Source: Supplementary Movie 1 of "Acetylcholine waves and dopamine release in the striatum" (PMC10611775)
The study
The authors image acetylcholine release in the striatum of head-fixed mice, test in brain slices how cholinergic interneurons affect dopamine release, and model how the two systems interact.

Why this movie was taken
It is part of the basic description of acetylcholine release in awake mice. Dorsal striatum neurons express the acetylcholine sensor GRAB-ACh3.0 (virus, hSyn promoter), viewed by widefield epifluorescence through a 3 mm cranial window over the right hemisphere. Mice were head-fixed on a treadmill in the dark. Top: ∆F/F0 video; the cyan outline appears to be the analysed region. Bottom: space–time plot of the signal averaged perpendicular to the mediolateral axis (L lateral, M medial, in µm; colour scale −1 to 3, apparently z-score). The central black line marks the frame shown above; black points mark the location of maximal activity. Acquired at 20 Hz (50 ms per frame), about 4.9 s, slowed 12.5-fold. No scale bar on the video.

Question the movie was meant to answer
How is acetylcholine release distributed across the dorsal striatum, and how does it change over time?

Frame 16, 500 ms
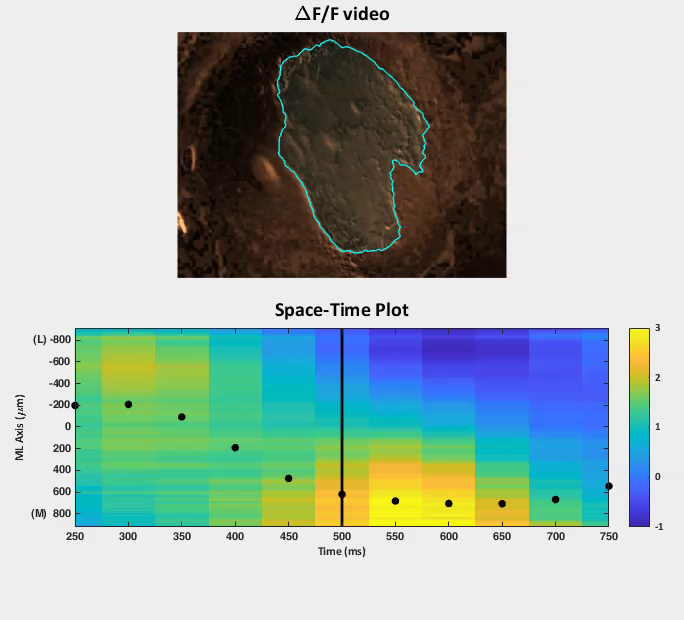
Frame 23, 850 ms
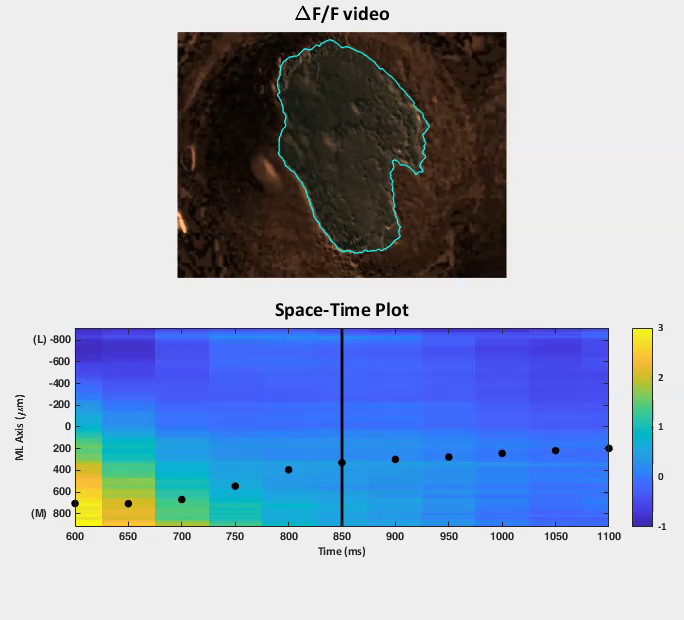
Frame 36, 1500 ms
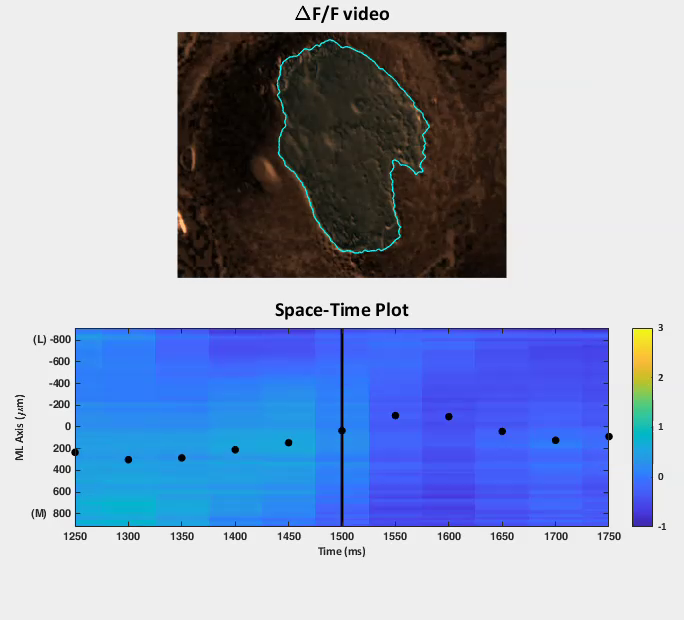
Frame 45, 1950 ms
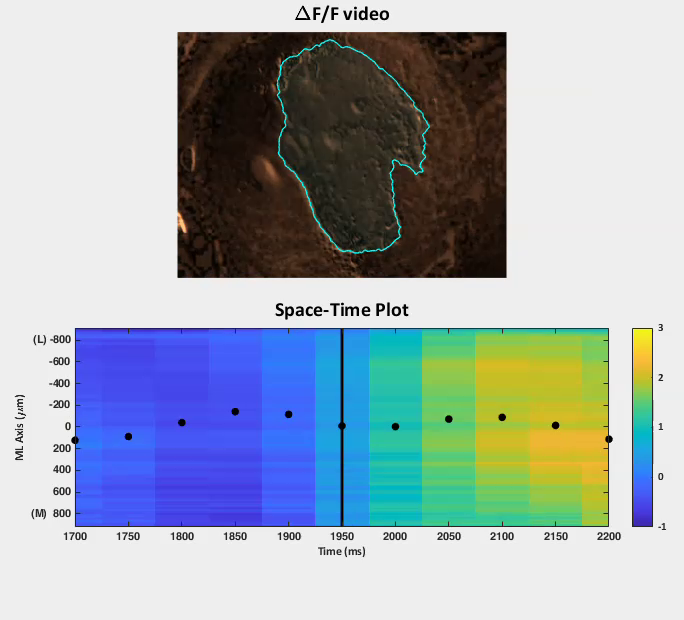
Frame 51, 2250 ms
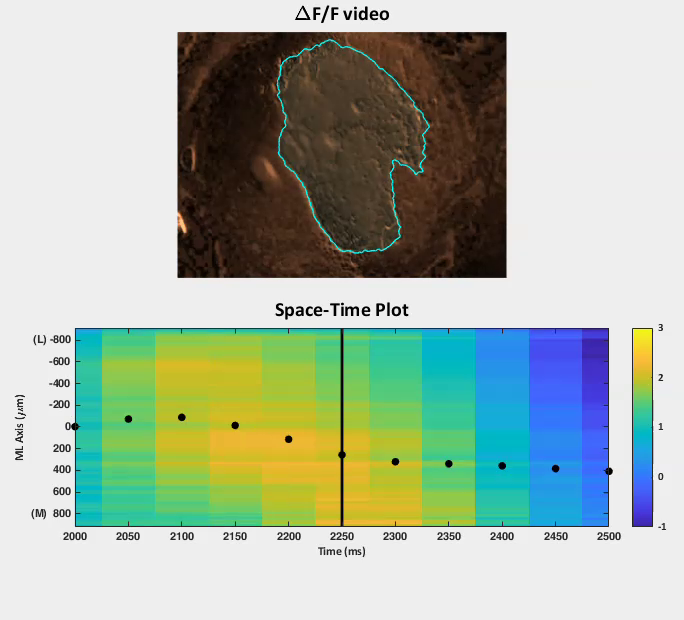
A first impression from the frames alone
Lateral acetylcholine repeatedly dips while medial tissue is releasing. Lateral tissue falls below zero while medial tissue is high on four occasions: about -0.8 at 600 ms with medial near 3; about -0.5 at 2900-2950 ms during the medial ramp; about -0.45 at 3700 ms near the medial rebound; and about -0.75 at 4300 ms at the end of the medial plateau. Two of these dips (2900-2950 and 4300 ms) do not directly follow a strong lateral burst, so burst after-hyperpolarisation explains them poorly. The mirror case, deep medial lows during lateral release, is not evident. Inference: medial activity, or whatever drives it, may actively suppress lateral interneurons through inhibitory circuits or dopamine spread. Alternatives are a shifted input map, low phases of independent fluctuation, or baseline processing.

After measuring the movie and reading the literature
Lateral acetylcholine lows have no special medial link
The outer striatum's acetylcholine signal does go low on four occasions while the inner edge is brighter, but two of these look like a wave leaving the outer side first, two are ordinary quiet levels beside a local inner rise, and equally deep lows occur without inner activity.

What decides cause cannot be tested here: nothing was stimulated or blocked, and dopamine was not recorded. What can be tested is whether lateral acetylcholine lows are tied to medial release.

The reader's four values are right: lateral -0.83, -0.54, -0.39 and -0.74 with medial 2.76, 0.48, 1.06 and 1.40, at 600, 2950, 3700 and 4300 ms. The video panel agrees well for 600 and 4300 ms and weakly for 2950 ms.

The tie to medial release does not hold. Of nine lateral minima, five came with medial below its mean, including the two deepest. Shallow lows are rarer when medial is high (23% against 59% of frames); deep ones are equally frequent (9% against 11%). The mirror case occurs at 4650-4700 ms and in the second movie, and rank thresholds show no asymmetry (8 against 11). Zero is only the recording mean.

The four dips seem to be of two kinds. At 600 and 4300 ms a burst had passed from lateral to medial, and lateral tissue fell 245 and 304 ms before medial. Medial peaked and fell after lateral in four of five bursts. At 2950 and 3700 ms lateral tissue sat at its usual quiet level beside a separate medial rise; the burst before 3700 ms was the one in which medial led. So a wave explains two of four, and differing regional input is needed for the rest.

Some results go against this reading. Medial rise was later in only three of five bursts. A fixed delay fits only if chosen freely. In the second movie the ends are negatively correlated (-0.64), the lead is not significant (p=0.27), and one threshold pair gives more coincidences than chance. Lagged prediction changed direction with the number of lags, once favouring medial-to-lateral (p=0.04), so I draw nothing from it. Suppression is therefore unsupported rather than excluded; inhibition between cholinergic interneurons spans about half a millimetre in slices, an underestimate by its authors' account. Light outside the outline also follows the signal.

The paper plots the same phase, lateral dark with medial bright, as a wave in Fig. 1c,d,h, without discussing the lows. What is left is slight: lows deeper than the quiet level followed three of five lateral bursts, recalling the burst-pause of dorsolateral cholinergic cells in rats, but the medial edge did the same once.

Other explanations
1. Medial activity suppresses lateral interneurons (about 8%). For: the movie 2 antiphase, and one lagged-prediction setting. The lagged-prediction test is unstable and I no longer use it: in movie 1 medial-to-lateral p is 0.92, 0.07, 0.31 and 0.04 at 2, 3, 4 and 6 lags, lateral-to-medial 0.00, 0.00, 0.02 and 0.07; movie 2 is null at all. Against: the two deepest lateral lows had medial at or below baseline. Slice inhibition between cholinergic interneurons reached 521 um (PMC7547109), about a third of the separation here; that range is described there as an underestimate.

2. Different inputs or independent regional fluctuation, without a wave (about 20%). For: the 2950 ms ramp, the 3650 ms medial rebound, and variable lags. Against: a lag of 100-150 ms that survives leaving out any burst.

3. Artefact: blood volume, defocus, scattered light (about 7%). For: light outside the outline follows the signal (r=0.93 right, 0.75 left) and I found no sensor control in the passages searched. Against: a global artefact does not create the lateral lead; z-scoring as described removes no common mode and does not force antiphase.

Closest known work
Nearest: PMC10611775 (source; opened). Same experiment, and the same lateral-off, medial-on phase plotted as a wave. Left over: signed depth of the lows and their timing relative to medial release, which gave no special link.

PMC11474027 (opened at passages): burst-pause-rebound in rat dorsolateral cholinergic cells, mainly a pause in dorsomedial ones. Same: lateral burst then low. Differs: cue-evoked spikes, no simultaneous map.

PMC12871720 (preprint; opened at passages): ACh dips in anterior dorsolateral striatum follow dopamine peaks; dopamine stimulation suppresses ACh there. Offers a local route to lateral dips. Differs: no lateral-medial ACh test in the passages read.

PMC12137636 (opened at passages): regional ACh peaks and dips with opposing changes in learning; has null-sensor control. Differs: cues and rewards.

PMC7547109 (opened at passages): polysynaptic inhibition between cholinergic interneurons in slices, up to 521 um.

PMC12711930 (opened at passages): micro-scale heterogeneous ACh without clear propagation.

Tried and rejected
Lagged prediction (Granger-style): claimed in my first draft as supporting lateral-to-medial order; withdrawn because the answer changes with the number of lags. Fig. 1c as the same event: withdrawn after enlarging it. A single wave explaining all four dips: withdrawn, since the 3400 ms burst leads medially and the 2950 ms rise is medial only. Common-mode subtraction: r=-0.86 between ends, rejected because subtraction favours it. Zero-based thresholds (14 to 0): rejected because L and M have different means (0.23, 0.67). Movie 2 read with movie 1 coordinates: residual 110, redone at 3.8. Movie 2 rank asymmetry (11 against 18, p=0.008, opposite direction): not used, 24% of lateral values sit at the floor. The lateral past/fixed-delay model at 100-300 ms gave 2 to 16 coincidences, so it fits only if the delay is chosen freely.

